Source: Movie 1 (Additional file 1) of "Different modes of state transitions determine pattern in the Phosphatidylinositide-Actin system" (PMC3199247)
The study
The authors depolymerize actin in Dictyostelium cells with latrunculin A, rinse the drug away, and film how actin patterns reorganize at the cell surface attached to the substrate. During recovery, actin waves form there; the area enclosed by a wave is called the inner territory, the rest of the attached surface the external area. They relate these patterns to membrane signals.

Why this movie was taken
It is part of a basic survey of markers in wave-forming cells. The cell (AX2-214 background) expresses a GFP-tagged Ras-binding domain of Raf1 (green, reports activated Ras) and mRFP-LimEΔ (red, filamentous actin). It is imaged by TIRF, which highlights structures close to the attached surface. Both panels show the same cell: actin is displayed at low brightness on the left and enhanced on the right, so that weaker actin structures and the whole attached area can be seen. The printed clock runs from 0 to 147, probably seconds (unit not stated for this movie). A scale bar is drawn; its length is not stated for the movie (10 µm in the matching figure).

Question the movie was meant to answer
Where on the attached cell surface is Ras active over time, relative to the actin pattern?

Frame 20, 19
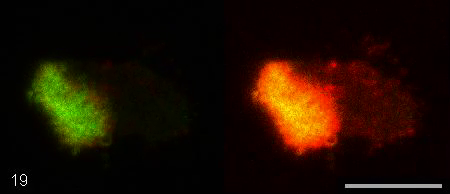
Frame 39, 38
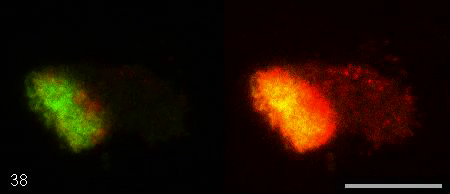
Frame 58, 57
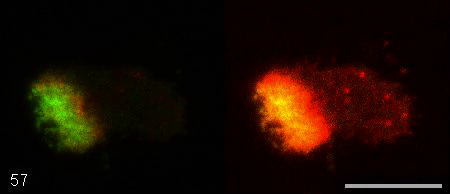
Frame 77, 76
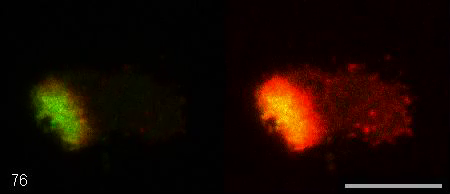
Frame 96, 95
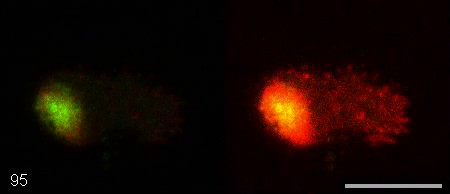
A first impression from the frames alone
The two sides of the territory have opposite Ras-to-actin ratios, as if it were a wave running into the cell edge. Seen: the inward-facing border carries an actin-rich, Ras-poor fringe and moves steadily toward the cell edge. The opposite side hardly moves and, from about clock 41, carries small lobes rich in Ras-GTP but poor in actin. Inference: the territory may not simply be decaying in place. It may be polarized in phase, with a Ras-first front held at the cell edge and an actin-last back catching up with it, so that the wave ends when back meets front. This would explain why loss is one-sided for most of the movie. The alternative is that the cell-edge lobes only look actin-poor because they are thin or poorly apposed membrane.

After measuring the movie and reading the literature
Active Ras vanishes before actin at retreating border
In one recovering amoeba, a patch of active Ras on the underside shrinks from its inner side, where a fringe of actin remains after Ras has gone, while the side at the cell edge has no clear fringe until that side also shrinks; why the two sides differ was not tested.

What cannot be tested comes first. This is one cell and one extinction. The paper offers no second Ras movie, no membrane marker for apposition and no Ras territory in a cell interior. Cause is therefore open.

The observation holds. In frames 39–96 the inward border of the Ras territory moves toward the cell edge at about 0.025 µm per clock unit, carrying an actin-rich, Ras-poor fringe, while the other side stays put. The two sides differ by 1.2–1.4 log2 units in frames 39–80, and in the same direction in every frame from 1 to 110. This survives channel shifts of 3 px and the unsaturated right panel. Lobes with Ras up to 0.6 µm beyond actin exist on the cell-edge side, though video colour blocks make single-lobe ratios unsafe.

The interpretation holds by half. Actin does outlast Ras: half-level loss comes a median of 15 units later in the cell-edge area and 17 in the inward area. With fixed thresholds the lag is shorter, 4–9 at the edge and 9–16 inward, so I give no single value. I withdraw my earlier claim that fringe width follows border speed: on independent blocks the correlation is moderate when pooled and inconsistent within lines.

A Ras-first front at the cell edge is not supported. Both labels fluctuate there together, with no lead at one-frame resolution; a codec control shows that compression did not create this. In frames 39–80 the ratio there is about that of the interior. Actin never overtakes Ras in the lobes before they retreat. After frame 97 that side retreats too and gains an actin fringe in all 6–8 blocks, and by frames 111–122 it is the more actin-rich side. A stalled front from before filming remains possible.

Evidence against my reading: Ras fades over the whole territory late while actin holds, which could produce the late reversal without border kinetics. The inward fringe is present from the first frames, as a standing actin wave would be. Actin, but not Ras, falls at the cell-edge rim in frames 39–80; thin lobes may explain this, untested.

Fig 3B of the source is this cell and plots the asymmetry at one time without discussing it. Ras ahead of PIP3 and a trailing actin band are known from giant cells. Movie 3's retracting wave shows similar actin asymmetry (7 of 7 frames); Movie 4 does not separate retraction from expansion. What remains new is the timing of one territory's end. Following Ras, actin and a neutral membrane marker through several extinctions, at edges and inside cells, would decide.

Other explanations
1) Standing actin wave at any Ras/external interface, absent at the cell edge for lack of an interface. For: present from frame 1; plotted in Fig 3B; Fig 2 draws an actin rim all round; giant-cell waves have actin at both borders; weak within-line speed link. Against: the late fringe on the cell-edge side. About 30% as main cause; contributes in any case.
2) Phase-polarized pulse: Ras-first front held at the cell edge, actin-last back catching up (first reader). For: opposite ratios, Ras contour outside actin in the lobes, one-sided loss. Against: no Ras lead in edge fluctuations (lag 0, r=0.88; 0.29 in core). A codec control with red decoupled in time gave −0.03, so compression did not create this. Edge ratio about equals core in 39–80 and actin never overtakes Ras in the lobes. Not excluded: a front that had fired before filming and stalled, or a lead under one frame. About 12%.
3) Apposition or thin lobes. For: zero-lag co-fluctuation at the edge. Against as full account: Ras holds while actin falls in the rim, and shorter-wavelength green should dim first on lifting (established optics). Thin, cortex-poor membrane may make the lobes (about 60% for lobes, untested), not the inward fringe (about 5%).
4) Misregistration, saturation, bleed. Rejected by; bleed is equal on both sides. Under 3%.

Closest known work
Nearest: PMC6413885 (opened), basal waves in fused giant cells. LimE has bands at both borders of the PHcrac band, the trailing one punctate; RBD peaks 1.68±0.94 µm ahead of PHcrac along propagation (26 cells listed for RalGDS and 26 for RBD); waves stop on their own. Same: Ras early, actin band trailing. Differs: actin also leads; no Ras/actin pair followed to extinction at a cell edge in the passages read.
PMC2851664 (opened): actin peaks at the border of the PIP3 area and waves reverse. Same border actin; PIP3 not Ras, no off lag seen.
PMC5154761 (opened): Ras/PIP3 patches ringed by SCAR, including basal waves. Same core and rim; complete rings, no extinction timing seen.
PMC12380181 (opened): review, nothing on this lag in the passages read.
PMC3199247 (source, opened): see above.
PMC5481797 (listing only): dorsal ruffles as bistable fronts.
Left as new: two-colour timing of one territory's end at a cell edge, and the late appearance of the fringe there.

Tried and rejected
- Fringe width as a readout of border speed: withdrawn. r=0.81 did not hold within lines on independent blocks.
- One constant lag: withdrawn; depends on threshold and region.
- Misregistration and saturation: rejected. Zero-lag edge correlation as a codec product: rejected.
- Ras lead at the cell edge: not found. The inward cross-correlation rose to the window limit (+20, r=0.41) and gives no lag value.
- Centre-of-mass separation: noisy, not used. Debris registration (2.75, 0.5 px) contaminated by the territory corner, and whole-cell registration (−0.5, −2.5 px, r=0.88) weak because labels differ; the ±3 px tests cover their size.
- Movie 4 as support for retraction: rejected. In Movies 2/3 a fixed ratio cut mixes some PIP2-rich border into the inward band.
- Corrected from the first version: Movie 3 count is 7 of 7 and 5 of 6.
- Not runnable: apposition marker, interior Ras territories, lifetime against width divided by back speed.

